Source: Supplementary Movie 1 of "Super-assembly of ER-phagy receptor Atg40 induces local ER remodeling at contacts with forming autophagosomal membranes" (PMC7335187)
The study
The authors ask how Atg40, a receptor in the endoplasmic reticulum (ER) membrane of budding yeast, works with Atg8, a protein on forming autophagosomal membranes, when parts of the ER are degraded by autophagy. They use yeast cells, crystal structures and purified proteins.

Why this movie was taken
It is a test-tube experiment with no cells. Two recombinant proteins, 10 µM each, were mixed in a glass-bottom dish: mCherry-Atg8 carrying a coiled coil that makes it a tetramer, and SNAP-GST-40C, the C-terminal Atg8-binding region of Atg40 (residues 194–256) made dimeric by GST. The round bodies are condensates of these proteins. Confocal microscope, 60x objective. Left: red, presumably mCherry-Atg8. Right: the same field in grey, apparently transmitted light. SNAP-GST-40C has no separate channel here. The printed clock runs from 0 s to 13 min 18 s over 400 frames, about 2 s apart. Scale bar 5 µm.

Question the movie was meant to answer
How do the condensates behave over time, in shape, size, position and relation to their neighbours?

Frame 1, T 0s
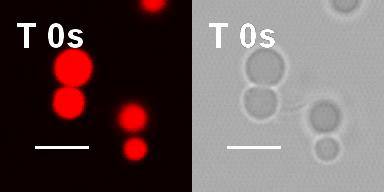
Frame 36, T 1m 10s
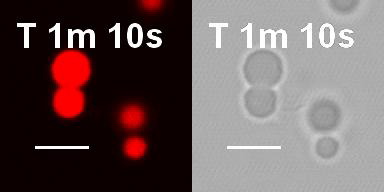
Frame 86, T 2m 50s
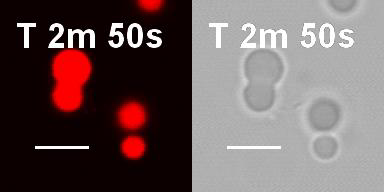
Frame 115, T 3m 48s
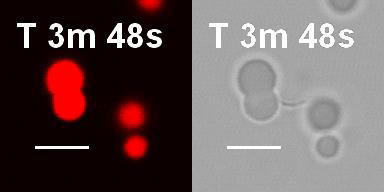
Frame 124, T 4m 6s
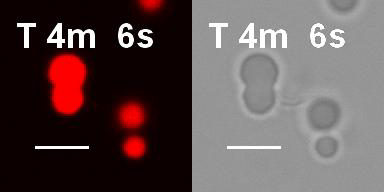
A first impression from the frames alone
Coalescence takes minutes, so the Atg8–Atg40 material has a very low ratio of surface tension to viscosity. Two separate outlines become a necked dumbbell, then a notched capsule, then an ovoid. The length-to-width ratio falls from about 1.8 to 1.25 over 13 min without reaching a sphere. The excess over 1 decays with a time constant of roughly 11 min for a body about 4 µm wide. If simple viscous relaxation applies, surface tension divided by viscosity is only of order several nm per second. Long-lived multivalent Atg8–Atg40 bonds could cause this, as could very low surface tension or a partly elastic network. If the same holds at the ER–autophagosome contact, Atg40–Atg8 clusters would act as a slow, adhesive layer rather than a freely flowing one. Tilt and focus affect single measurements, but the overall trend is larger than that scatter.

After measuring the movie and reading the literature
Atg8–Atg40 droplets merge slowly, over many minutes
In the one merger filmed, two touching droplets of purified Atg8 and the tail of Atg40 take more than 13 minutes to become one still slightly oval body, which fits the authors' own words that the droplets coalesce slowly and are "semi-liquid".

The key tests of the interpretation cannot be run here: there is one fusion, no size series, no z-stack, no mutants and no other movie. What can be said is about that single event.

In 1 of 1 fusions, a touching pair of Atg8-tetramer/Atg40C droplets shortens from 6.5 to 5.1 µm, its neck fills from 2.0 to 3.9 µm and its width rises from 3.75 to 4.08 µm. Length over width falls from 1.74 to 1.25, and the body is still oval when the movie ends. The excess decays with a time constant of about 9 min (487–586 s by bootstrap over two thresholds), rather than 11, though a single exponential is only a rough description.

Tilt is the obvious artefact. With frames not selected by volume, apparent volume rises 4–15% depending on threshold, while length falls 21–22% and the body widens; a round neighbour stays round. Two stretches, near 6 and 12 min, are out of focus and unreliable.

The material behaves as a very thick fluid. A sintering model gives a tension-to-viscosity ratio of 2–9 nm/s, the order the reader proposed, but no better than an order of magnitude. The ratio does not tell viscosity from tension. The authors' bleaching plot favours viscosity: about 36% of Atg40C and only about 7% of Atg8 recover in 215 s. Long-lived bonds are a reasonable inference, not a result.

Whether the body would ever become a sphere is open. A fit to the last five minutes prefers a plateau near 1.23, and the final slope is not distinguishable from zero; yet a fit from 300 s finds no plateau, and the final ratio is slightly below extrapolation. Partial elasticity is neither shown nor excluded.

The step to the ER–autophagosome contact is unsupported. These are three-dimensional droplets of engineered proteins; in yeast, 4×Atg8-GFP in Atg40 assemblies recovers to about 0.7 in 50 s, although construct and geometry differ.

Novelty is low. The authors write that "the droplets slowly coalesced", cite this movie and call them "semi-liquid". The new part is a rate for one event. Elsewhere, stronger stickers slow fusion in DNA droplets and arrest it in simulations, and coiled-coil strength sets condensate mobility. The value here, 110–450 s/µm, is slow beside several purified condensates, while a nucleolar entry appears slower still (units inferred).

Verdict: observation confirmed for one fusion; interpretation partly supported; conclusion already in the source in words.

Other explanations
1. Partly elastic or ageing network heading to arrest (about 20%, may coexist). For: a fit from 500 s on, out-of-focus frames left out, prefers a plateau at 1.22–1.24; late slopes are indistinguishable from zero or slightly positive (also +0.026±0.009 per min); FRAP incomplete. Against: the same fit from 300 s gives an end point below 1, and the late ratio is not above extrapolation. Unresolved.
2. Tilt/focus illusion of shortening (about 5%). For: focus drifts, body turns. Against: widening, no loss of apparent volume, round neighbour.
3. Drag or pinning by glass, or by the thread beside the body, as the main brake (about 10%). For: the thread persists. Against: the body keeps turning, frame-to-frame angle s.d. 3–4°. Contact was not imaged.
4. Very low surface tension rather than high viscosity: not separable here (about 10% as sole cause).
5. The lower pair, which did not merge (0 of 1): intensity dip and 2.9 µm spacing persist, but different focal planes mean they may not touch. Uninformative.
Percentages overlap.

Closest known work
Nearest: PMC7335187 itself (opened). Same droplets; slow coalescence and semi-liquid state already stated. Left as new: only the time course of one fusion and an order-of-magnitude tension/viscosity ratio.
PMC8514506 (opened): four condensates, fusion 30 ms–1.8 s at 3 µm radius; far faster; warns that the viscocapillary ratio can mislead in viscoelastic droplets.
PMC10044877 (opened): DNA droplets, exponential aspect-ratio decay, 0.9–26 s/µm rising with sticker length; ours about 110–450 s/µm; other material.
PMC12289542 (opened): review; nucleolus entry 1.5 and 3000 would mean about 0.5 nm/s if in µN/m and Pa·s (units inferred), slower than here.
PMC11788481 (opened): simulations; slow sticker exchange arrests merger.
PMC10693550 (opened): coiled-coil strength sets mobile versus immobile condensates.
PMC7782522 (opened): p62 gels, FRAP recovery 9.2 min; an autophagy precedent, not Atg40.
PMC13684435 (abstract only): affinity tunes mobility.

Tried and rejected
Tilt or threshold artefact: rejected by unselected volume and width, two thresholds and a round neighbour. My first volume test was circular (frames chosen by volume) and was replaced. "No plateau": withdrawn, since a late-only fit favours 1.22–1.24 while longer fits do not. Slowing with age: neck and length fits contradict each other, so no claim. Lower pair as control: possible depth offset. Splice near 4 min: a smooth brightness ramp, no shape jump. Direct meaning for the ER contact: unsupported, as Atg8 in cell assemblies recovers quickly.

